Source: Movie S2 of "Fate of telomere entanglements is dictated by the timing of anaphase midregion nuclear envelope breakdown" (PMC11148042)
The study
The authors use Schizosaccharomyces pombe lacking the telomere protein Taz1 (taz1Δ), in which replication forks stall at telomeres and telomeres of different chromosomes can become entangled. They combine genetics and live imaging of mitosis to ask what affects the fate of these entanglements.

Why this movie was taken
It is example #2 of four films following the nuclear envelope and RPA together in a dividing taz1Δ cell kept at 32 °C, the permissive temperature. Green: GFP-Bqt4, an inner nuclear envelope protein (an extra copy; the native gene is unmodified). Red: Rad11-mCherry, a subunit of RPA, which binds single-stranded DNA; RPA bridges between separating chromatin masses serve as the marker of telomere entanglements. Single merged panel, 6 frames. The general methods describe deconvolved maximum projections of 16 planes 0.4 µm apart. No clock is printed and the frame interval for this movie is not stated. The white scale bar is unlabelled (5 µm in the paper's figures unless specified; not confirmed here).

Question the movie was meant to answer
How do the RPA and Bqt4 signals between the dividing nuclei change over time, and how do their timings compare?

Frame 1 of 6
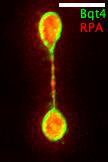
Fission yeast divides by closed mitosis: the nuclear envelope stays around the chromosomes while an intranuclear spindle elongates and draws the nucleus into a dumbbell. The two daughter nuclei stay linked by a thin membrane bridge, which is known to open locally at its midregion in anaphase [PMC11228871]. Bqt4, an inner-membrane protein that also anchors telomeres to the envelope, outlines this compartment here. RPA coats single-stranded DNA but also has a free nucleoplasmic pool. Without Taz1, strand invasion between stalled telomeric forks entangles non-sister chromosomes [PMC11228871], so DNA may be stretched between the separating masses.

This cell is already well into anaphase. Two rounded daughter nuclei, each rimmed by Bqt4 and filled with RPA, sit far apart on a taut bridge, and one still tapers into its neck. RPA runs along the whole bridge and is strongest near its middle, consistent with an unresolved entanglement exposing single-stranded DNA, although some of it could be nucleoplasmic RPA in the tube. Bqt4 is strongest at the tapering upper neck and continues more weakly, but without a break, to the other nucleus, so membrane probably still encloses the DNA. The test now is whether RPA or Bqt4 leaves the bridge first.

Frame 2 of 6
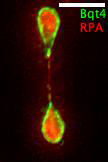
The bridge is being dismantled while the daughters are still linked. Bqt4 has lost about 95% of its signal across the midzone, leaving dim patches nearer the nuclei, while a faint but continuous RPA thread still spans the gap. Bqt4 in the nuclei falls only about a quarter, so bleaching cannot explain the loss from the bridge. It fits local opening or removal of the inner membrane, though Bqt4 could also be leaving a membrane that persists. RPA on the bridge fell by at least 70% too, and its central bright stretch is gone, so some was probably nucleoplasmic RPA or shed from single-stranded DNA. The residual thread suggests that some RPA-coated DNA outlasts Bqt4 there.

Both nuclei have become teardrops pointing at each other, even as their far ends moved slightly apart. Probably the spindle is still pushing the poles outward while a tether, DNA or membrane, holds the inner sides. Bqt4 is concentrated at the upper neck. Nuclear RPA dims in both daughters, by about as much as Bqt4, so there is no sign of a gross leak, but these markers cannot show that the necks are sealed.

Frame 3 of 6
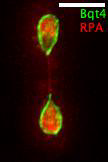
Spindle elongation seems to have ended, and the daughters are moving back toward each other: the distance between their far ends has shortened by about an eighth. The unlabelled spindle has probably disassembled, which in fission yeast is known to require its exposure to cytoplasm through the opened midregion [PMC11228871]; that fits Bqt4 having left the midzone first. Nothing would then push the poles apart, and a stretched tether could pull the nuclei inward. A tilt of the cell could also shorten the projected distance. Both nuclei still taper toward the bridge, and the faint RPA thread between their tips remains straight, as expected if a connection still carries tension.

Bqt4's residual bridge patches are gone, and it now ends at a closed-looking tip on the upper nucleus, where it overlaps RPA, and a short stub on the lower. The RPA thread has dimmed by about a third but still stands out from the background, which strengthens the case that some RPA-coated DNA outlasts Bqt4. The upper nucleus has drawn in its neck, and RPA has thinned inside it just behind the tip, perhaps where the trailing nucleolus sits. Both nuclei retain RPA, so neither has visibly lost its contents.

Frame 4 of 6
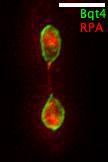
The daughters keep being drawn together while a connection persists. Their far ends have closed by roughly another eighth, with the upper nucleus moving most, while the RPA thread stays straight and shortens. That is what a stretched tether recoiling without opposing spindle force would do, although the spindle is not labelled and other forces could move the nuclei.

The thread carries about as much RPA per unit length as before, so as it shortens its total RPA falls and there is no sign that more is binding. The midzone still lacks Bqt4, so RPA outlasting it there is now better supported. The main local change is at the upper nucleus's tip: RPA stays as strong as before, but Bqt4 drops to the level of the neighbouring rim and fades along a small RPA-rich cone that narrows into the thread. The tip has probably lost much of its Bqt4, leaving DNA emerging from the nucleus, but nucleoplasm in a Bqt4-poor membrane neck could look similar.

The upper nucleus stays elongated toward the thread and the lower remains pear-shaped. Both still hold RPA, so neither shows a gross leak. Bqt4 dims around the upper rim too, so bleaching may contribute to its weaker tip.

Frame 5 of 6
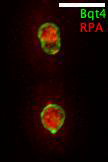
The last connection between the daughters has given way. The RPA thread and the cone beyond the upper nucleus are both gone, while the nuclei lose only about a tenth of their RPA, so bleaching is an unlikely cause. The inner tips have drawn in and the Bqt4-free gap has widened by about 70%. Roughly half of that is tip retraction; the rest is the nuclei moving apart, which reverses their approach. This is how nuclei could respond when a tether under tension is released, so the entangled DNA was probably resolved or broken. Microtubules pulling on the nuclei could also separate them, and RPA could have been stripped from DNA that remains. The frames cannot distinguish these.

Bqt4 therefore left the midzone by frame 2, whereas RPA persisted there through frame 4. Both nuclei now carry RPA at the pole facing the old bridge: a patch overlapping Bqt4 on the upper nucleus's inner rim, and a small spot protruding just beyond Bqt4 on the lower nucleus. They may be the two retracted ends of the thread. Bqt4 also forms a bright point at the lower nucleus's far end, perhaps where microtubules pull at the spindle pole body, which is unlabelled. Both envelopes look continuous, with no gross leak.

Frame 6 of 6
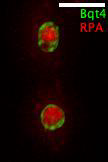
The daughters have settled into two separate nuclei, with no sign of the tether re-forming. Neither RPA nor Bqt4 returns between them, and the gap stays about as wide as after the release, so the loss of the RPA thread was not a one-frame dropout. The RPA spot that protruded from the lower nucleus's inner pole is gone, perhaps drawn back in or lost. The lower nucleus has also lost its Bqt4-rich point and become round, which suggests that whatever pulled on its far end was transient, perhaps microtubule force at the pole body. The upper nucleus has lost its waist and is now an oval.

Bqt4 gathers in patches on both rims, probably as inner membrane and Bqt4 redistribute while the nuclei relax. RPA fills the lower nucleus but leaves a pocket at the upper nucleus's inner end, supporting the earlier guess of a trailing nucleolus. Both nuclei retain RPA, so there is no gross leak.

In this cell, Bqt4 cleared the midzone first and RPA followed later. That order fits the membrane bridge opening before the entanglement was lost, but does not show that one caused the other.

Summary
In the closed mitosis of fission yeast, the nuclear envelope encloses the separating chromosomes and stretches into a membrane bridge between the daughters. Without Taz1, entangled telomeres of non-sister chromosomes [PMC11228871] can leave DNA spanning that bridge. Timing here is by frame only, because the interval is not stated.

In frame 1 this cell is already in late anaphase, with RPA and Bqt4 along a taut bridge. By frame 2 Bqt4 has almost gone from the midzone, RPA has fallen sharply to a faint thread, and both nuclei are teardrop-shaped. Through frames 3 and 4 the daughters draw together, their end-to-end distance shrinking by nearly a quarter, while the thread stays straight. This suggests a DNA tether pulling once the unlabelled spindle stopped pushing. By frame 5 the thread is gone, the inner tips have retracted, and RPA remnants sit at the facing poles of both nuclei, consistent with a released connection. In frame 6 two separate nuclei remain, each still holding RPA.

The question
Both signals leave the bridge, Bqt4 first. Bqt4 and RPA share it in frame 1. By frame 2 Bqt4 has lost about 95% of its midzone signal, with dim patches nearer the nuclei that are gone by frame 3. RPA drops by at least 70% in frame 2 but persists as a thread, dimming by about a third to frame 3 and holding steady in frame 4, and disappears between frames 4 and 5. Frame 6 shows no return. Bqt4 thus clears about three frames before RPA. The other three films of this strain show the same order.

The movie answers the order clearly for this cell, but not the durations. Example #1 is labelled at 2-minute intervals; the same spacing here would make the lag roughly 6 minutes, but that is not confirmed. The movie cannot show that Bqt4 loss caused RPA loss, that membrane was absent, or whether the DNA was resolved or broken.

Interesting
1. The tether may carry force: the nuclei approach while it persists (frames 2–4), and their centres move about 13% apart when it disappears (frame 5). Confidence is low to moderate. In example #4 the nuclei also separate after the thread goes, but in examples #1 and #3 they do not, so spindle loss or cytoplasmic microtubules may move them instead. Label tubulin and cut the thread by laser; immediate recoil would support tension.

2. Both nuclei keep RPA although a thread crosses a Bqt4-poor midzone, so the necks may seal around DNA. Their RPA dims in parallel and about as much as Bqt4, as bleaching would predict; in example #1 one daughter loses its diffuse RPA much faster than the other after Bqt4 leaves the midzone, perhaps a real leak. Confidence is low to moderate, because bound RPA would stay even if a nucleus leaked. Follow a free nuclear reporter with Les1, Lem2 or Cmp7, and test their loss.

3. The upper nucleus has an RPA-poor pocket at its inner end, next to the tether's exit in frame 4. It is probably the nucleolus. Because rDNA lies at both ends of chromosome III [PMC6509349], that chromosome's telomeres might form the tether, but this is a guess; nucleoli often trail anyway. Label Gar2 and mark individual chromosome ends.

